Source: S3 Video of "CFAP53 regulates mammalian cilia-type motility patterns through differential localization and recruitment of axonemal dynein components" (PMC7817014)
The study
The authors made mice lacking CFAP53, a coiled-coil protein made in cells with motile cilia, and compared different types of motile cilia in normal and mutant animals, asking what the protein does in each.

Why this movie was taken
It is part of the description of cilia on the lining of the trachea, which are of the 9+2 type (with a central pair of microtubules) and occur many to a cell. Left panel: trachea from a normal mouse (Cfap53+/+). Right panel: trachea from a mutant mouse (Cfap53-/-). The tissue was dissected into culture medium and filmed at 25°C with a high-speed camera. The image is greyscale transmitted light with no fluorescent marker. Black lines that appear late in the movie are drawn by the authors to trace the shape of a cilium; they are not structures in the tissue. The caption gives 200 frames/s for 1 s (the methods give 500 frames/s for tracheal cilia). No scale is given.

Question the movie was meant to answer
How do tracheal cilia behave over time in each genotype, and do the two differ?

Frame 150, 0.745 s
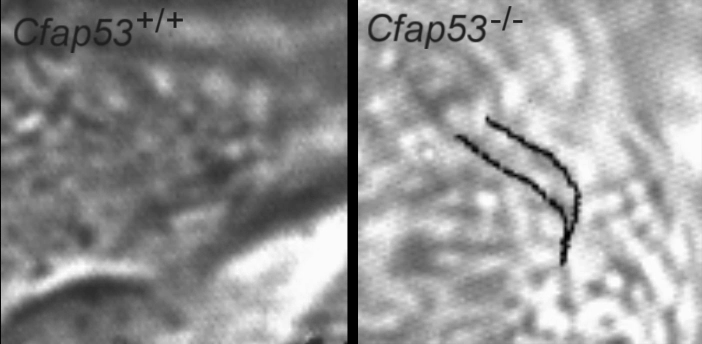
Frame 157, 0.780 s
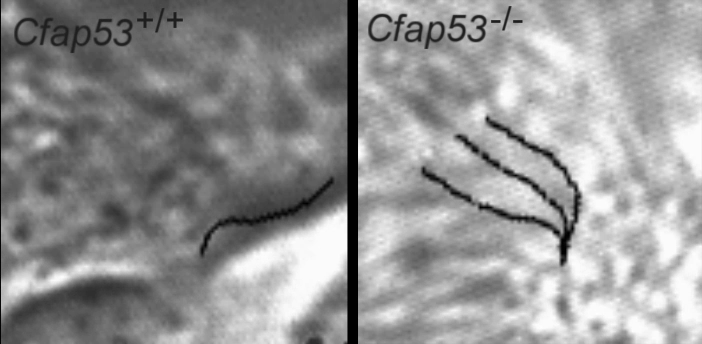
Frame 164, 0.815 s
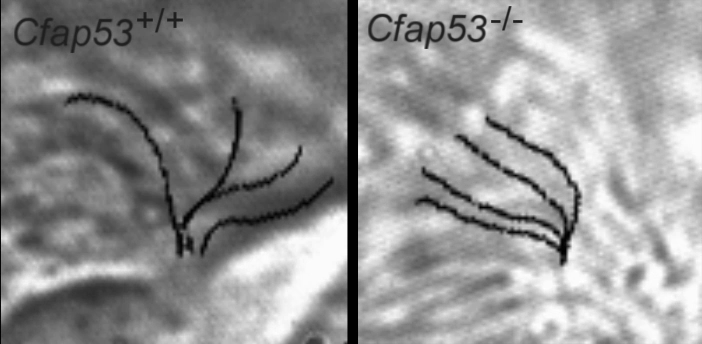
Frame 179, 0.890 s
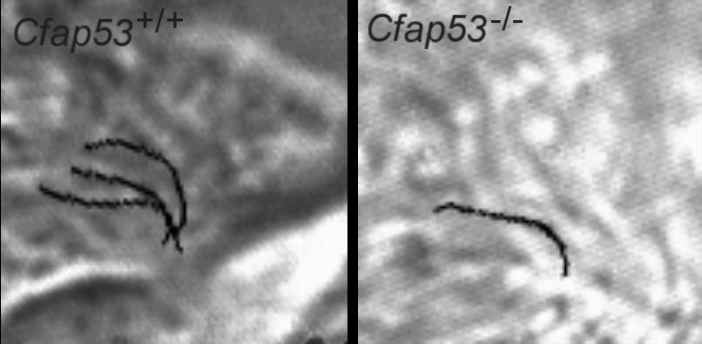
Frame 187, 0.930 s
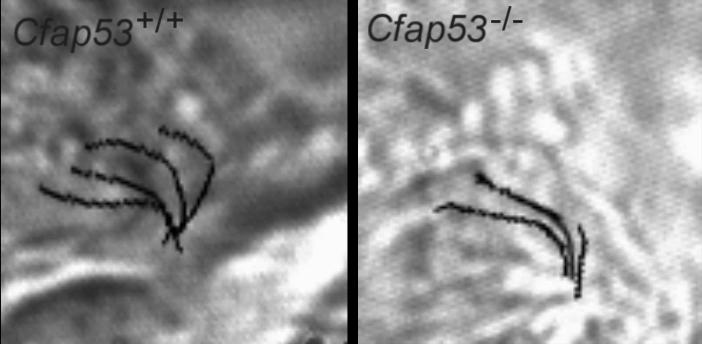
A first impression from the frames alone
The traced mutant cilium returns almost along its own forward path, so its stroke looks nearly reciprocal. Seen: the mutant's forward shapes (0.720, 0.745, 0.765, 0.790 s) and return shapes (0.890, 0.930, 0.960, 0.980 s) form two similar fans in reverse order. The bend moves toward the base on the way out and back to mid-shaft on the way in. The normal cilium uses clearly different paths: a long sweep of the whole shaft, then a return in which a bend runs out to the tip while the tip trails. Known: at this scale viscosity dominates, so a single cilium retracing its own path moves almost no net fluid, whatever its frequency. Inference: without CFAP53 the loss may be of bend propagation and stroke asymmetry as well as of angle, so transport could fall more than amplitude alone suggests. The return shapes keep a somewhat longer upright lower shaft, so some asymmetry may remain.

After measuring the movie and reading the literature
Mutant windpipe cilium appears to retrace its stroke
One traced windpipe cilium lacking CFAP53 seems to swing back almost the way it came, but only when the drawn bases are slid together as in the paper's own Figure 2G; as drawn in the movie, and for the size of its swing, its path is no more closed than normal.

The tests this claim needs most cannot be run: there is one traced cilium per genotype, the base is hidden, the view is two-dimensional and no flow was measured. The amplitude test that could be run came out against the claim in three of five treatments.

A cilium at this scale moves fluid only if its return takes a different route from its forward stroke. In the mutant trachea the first reader saw forward shapes (frames 145-159) and return shapes (179-197) forming similar fans in reverse order. They do, and together they span 52 frames, the recurrence time of the raw tissue. Twenty of those frames have no new trace.

Whether the path is retraced depends on the base. Return shapes start up to 36 pixels lower than forward shapes, a fifth of the shaft, although the paper finds normal cilium length. Superimposing the bases makes the fans nearly coincide: tip loop 0.057 of squared length against 0.469 in the normal cilium. Much of that gap is smaller swing. Divided by squared tip excursion, the loop is 0.094 against 0.178 superimposed, but 0.263 against 0.121 as drawn, and removing single traces makes the superimposed ranges overlap. A rough drag calculation gives lower net transport in the mutant in 19 of 25 settings, but reverses in 4 of 5 when the assumed surface is tilted by 40 degrees.

The raw images do not favour retracing. In 53 recurring mutant patches, beats resemble each other (0.44) but not a time-mirrored beat (0.15; reciprocal control 0.34). Crowded, out-of-phase cilia could hide reciprocity there, so this is only partial evidence.

The mutant panel looks more oblique than the normal one. Isolated mouse tracheal cilia separate their strokes partly in height, which such a view could conceal.

In brain ventricle cilia (S4, one cilium per genotype) the mutant path stays open, yet its amplitude-corrected loop is lower in all five treatments. That is a firmer sign of reduced asymmetry, in another cilium type. Dnah9 tracheal movies carry no traces.

The source paper already plots the overlap. Fig 2G superimposes the strokes from this movie, and its text reports a smaller angle, an inefficient effective stroke and lower frequency. Stiff, small strokes are known in dynein-arm disease. What is left as new is the word reciprocal and its consequence for transport, neither shown here. Side-view tracing of many cilia with visible bases, together with bead transport, would decide it.

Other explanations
(1) Real loss of path asymmetry in this cilium beyond smaller angle: about 30%. For: 5 of 5 uncorrected tip areas, 19 of 25 transport estimates, the S4 reduction. Against: 3 of 5 amplitude-corrected areas, one-trace-out ranges overlap, and the raw field is not time-reversible.
(2) View angle, may act together with either: about 35%. For: many end-on spots in the mutant panel, nearer side view in the normal one; isolated mouse tracheal cilia separate strokes in height; the +40 degree tilt reverses the transport contrast. Against: the mutant's projected shaft is not short (172 v 158 px).
(3) Forward and return traced on two neighbouring cilia: about 15%. For: base shift, all traces erased at 179. Against: total time equals one beat.
(4) Strictly reciprocal stroke: about 7%. For: equal-length trimming only. Against: the other four treatments, and the raw field.

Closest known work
PMC7817014 (opened; nearest): same movie, Fig 2G already draws the overlap; only the word 'reciprocal' and the fluid-transport inference are left as new, and these are untested.
PMC6197291 (opened passages): isolated normal mouse tracheal cilia keep a height gap between effective and recovery tip paths; no mutant.
PMC3562218 (opened passages): angle, stroke times, pauses and swept area in PCD cilia, and stiff, small strokes cited for dynein-arm defects; does not test retracing.
PMC9210797 (keyword search only, no match): Dnah9 mutant mice.
PMC4518617 (search opening only, not opened): tip tracking coupled to bead transport in PCD.

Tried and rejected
Whole-panel similarity matrix: recurrence but no mirrored stripes; confounded by phase differences between cilia. First patch mirror score: control reused identical frames; replaced by the cross-beat version. Re-finding traces in earlier beats: failed in both genotypes. Shape modes: ranges overlap. My first claim that the fall in asymmetry goes beyond smaller angle: withdrawn to 'cannot tell' after amplitude correction. Not possible with these files: more traced cilia, true bases, 3D view, bend velocity from sparse traces, bead transport.

